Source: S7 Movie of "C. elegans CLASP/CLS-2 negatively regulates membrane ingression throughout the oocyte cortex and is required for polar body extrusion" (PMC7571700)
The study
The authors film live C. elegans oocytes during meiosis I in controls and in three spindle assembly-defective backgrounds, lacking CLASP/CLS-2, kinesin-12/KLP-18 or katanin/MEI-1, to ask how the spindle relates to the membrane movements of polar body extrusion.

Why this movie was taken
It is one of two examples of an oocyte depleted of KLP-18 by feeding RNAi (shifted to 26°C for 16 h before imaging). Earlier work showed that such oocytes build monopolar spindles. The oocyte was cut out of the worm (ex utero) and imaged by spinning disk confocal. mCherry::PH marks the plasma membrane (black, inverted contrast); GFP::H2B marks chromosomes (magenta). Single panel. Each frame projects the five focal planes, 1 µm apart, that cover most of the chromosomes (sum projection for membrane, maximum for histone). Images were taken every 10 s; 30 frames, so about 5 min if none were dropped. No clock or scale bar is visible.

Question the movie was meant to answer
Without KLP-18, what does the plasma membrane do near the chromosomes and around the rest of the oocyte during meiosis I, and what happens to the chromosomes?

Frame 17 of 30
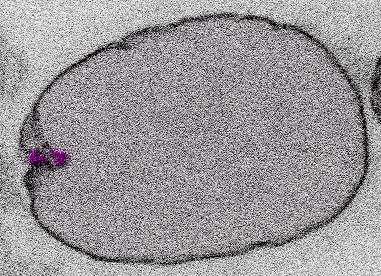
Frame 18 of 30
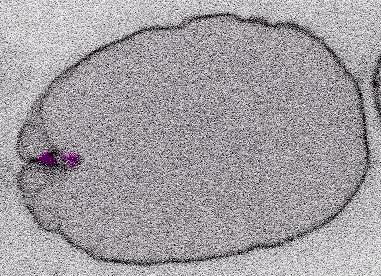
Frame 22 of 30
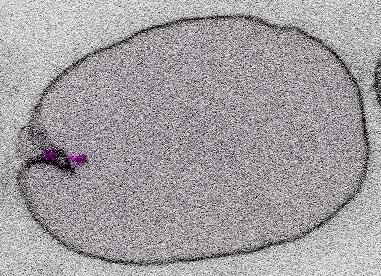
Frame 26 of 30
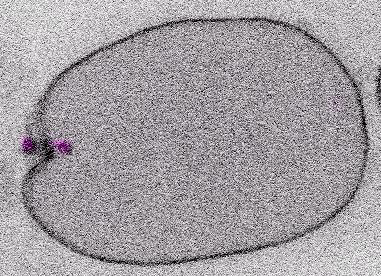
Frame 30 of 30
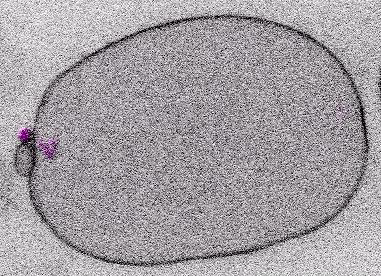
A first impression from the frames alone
The final external body looks empty, with the expelled chromatin beside it and not inside it. Seen: in frames 21-25 a faint-walled compartment lies on one flank, with the outer histone mass at its inner end. By frame 27 a compartment shows on the opposite side of that mass, and in frames 28-30 it is a sharp rounded outline with no visible histone inside. The compact outer mass sits at its rim next to dense membrane. Inference: this could be one body that rolled. It could also be two structures: a nearly cytoplasm-free membrane wrap around the chromatin, and a separate anucleate body pinched from the folded membrane. The second reading would mean membrane scission and chromatin capture can be uncoupled when the ring closes asymmetrically.

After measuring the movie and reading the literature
Expelled chromosomes sit beside, not inside, round body
At the end of this worm egg's first polar-body division, the expelled chromosomes lie next to a small round membrane-walled body with no visible DNA; the flattened images cannot show whether these are one lopsided polar body or two packets, and few other eggs in the study look like this.

The test that would decide between one body and two, viewing separate focal planes, cannot be run on these projected movies. What follows is therefore a firm observation with an open interpretation.

In a C. elegans oocyte lacking KLP-18 the spindle has one pole, yet the ring still closes and part of the chromatin is expelled. In frames 28-30 (3 of 3, one oocyte) a sharp oval outline lies against the oocyte, its centre 22-26 px from the centre of the outer histone mass. Lumen histone is not above cytoplasmic background, whereas the mass reads 56-86. Projection along z does not create that lateral offset, but can hide how the two are joined. No frames are duplicated.

Evidence points both ways. A dark line separates mass and lumen, which suits two compartments, but dense neck membrane lies just there in earlier frames. No membrane shows on the mass's exterior side; control chromatin gave the same negative, so that test has no power. The body was not watched forming: its site shows no outline at frame 26 and one at frame 28, while the chromatin shifts about 9 px. An existing body moving into the imaged planes fits better than one built in 20 s, by inference. The faint compartment of frames 21-25 is more likely a lobe of the furrow pit.

Of five other movies, S8 (klp-18) shows chromatin touching one end of a lumen and control S3 a histone-free outline apart from chromatin. Three were uninformative. In the paper's final panels the clear separation appears in 1 of 8 klp-18 oocytes that extruded, this one, and 1 of 8 enlarged control rows, apparently S3. It is thus uncommon and not shown to depend on KLP-18.

The most likely account (about 50%) is one polar body with chromatin packed at one end. A separately pinched empty body remains possible (about 25%), and an attached lobe or overlap of depths about 20%.

The paper pictures this moment: S5 Fig row four is this oocyte, and its 250 s panel, labelled as successful extrusion, shows chromatin beside the empty outline. The passages read do not comment on it; success was scored by histone staying outside. Single-plane overlays and myosin panels do not decide the matter. Six searches found no earlier report of a separate chromatin-free body here, which is weak evidence of absence.

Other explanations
(a) Two structures, a tight membrane wrap round the chromatin plus a pinched-off chromatin-free body: about 25%. For: closed outline, dark dividing line, lumen histone at background; control S3 similar. Against: no wrap resolved (a test without power), scission never seen, clear separation in only 1 of 8 extruding klp-18 oocytes and 1 of 8 enlarged controls. If true, S3 argues against KLP-18 loss as the cause. (b) A still-attached membrane lobe, or overlap of structures at different depths in the 5-plane sum: about 20%. For: lobes flank the pit in f18 and S5 Fig 130 s. Against: a sharp closed outline persists 3 frames after the rest of the surface has smoothed. (c) Debris or a neighbouring fragment: about 5%; against, it appears at the extrusion site and stays with the chromatin. (d) Codec or display artefact: under 1%.

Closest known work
Nearest: PMC7571700 (source, opened), which pictures this exact arrangement in S5 Fig and scores it as 'PB extrudes'; left as new is only a description, in one oocyte, that the visible sac and the expelled chromatin are side by side. PMC11581207 (opened): C. elegans second polar bodies with PH and H2B markers, condensed chromosomes in a membrane-bound corpse; later stage, no separate empty body in passages read. PMC10569601 (opened, first passages only): same group's follow-up on membrane ingression; none mentioned there. PMC7760350 (search opening only): ascidian polar body tethered by a midbody remnant; attachment, not empty bodies. PMC6168559 (search opening only): mouse spindle migration and protrusion. Six searches found no report of a chromatin-free body beside chromatin in C. elegans meiosis I.

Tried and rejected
Membrane rim around the outer mass: overlay leak calibrated on the inner mass gave r = -0.12, useless, so corrected values were discarded; raw edge profiles show no external rim, but nor does the control mass, so the negative was not used. A klp-18-specific effect: rejected, control S3 is comparable. A general feature: rejected by the figure counts. Tracing the f21-25 flank compartment into the f28-30 body: not possible, the later site shows no outline at f26. Single-plane overlays in S13 Fig: do not resolve it.

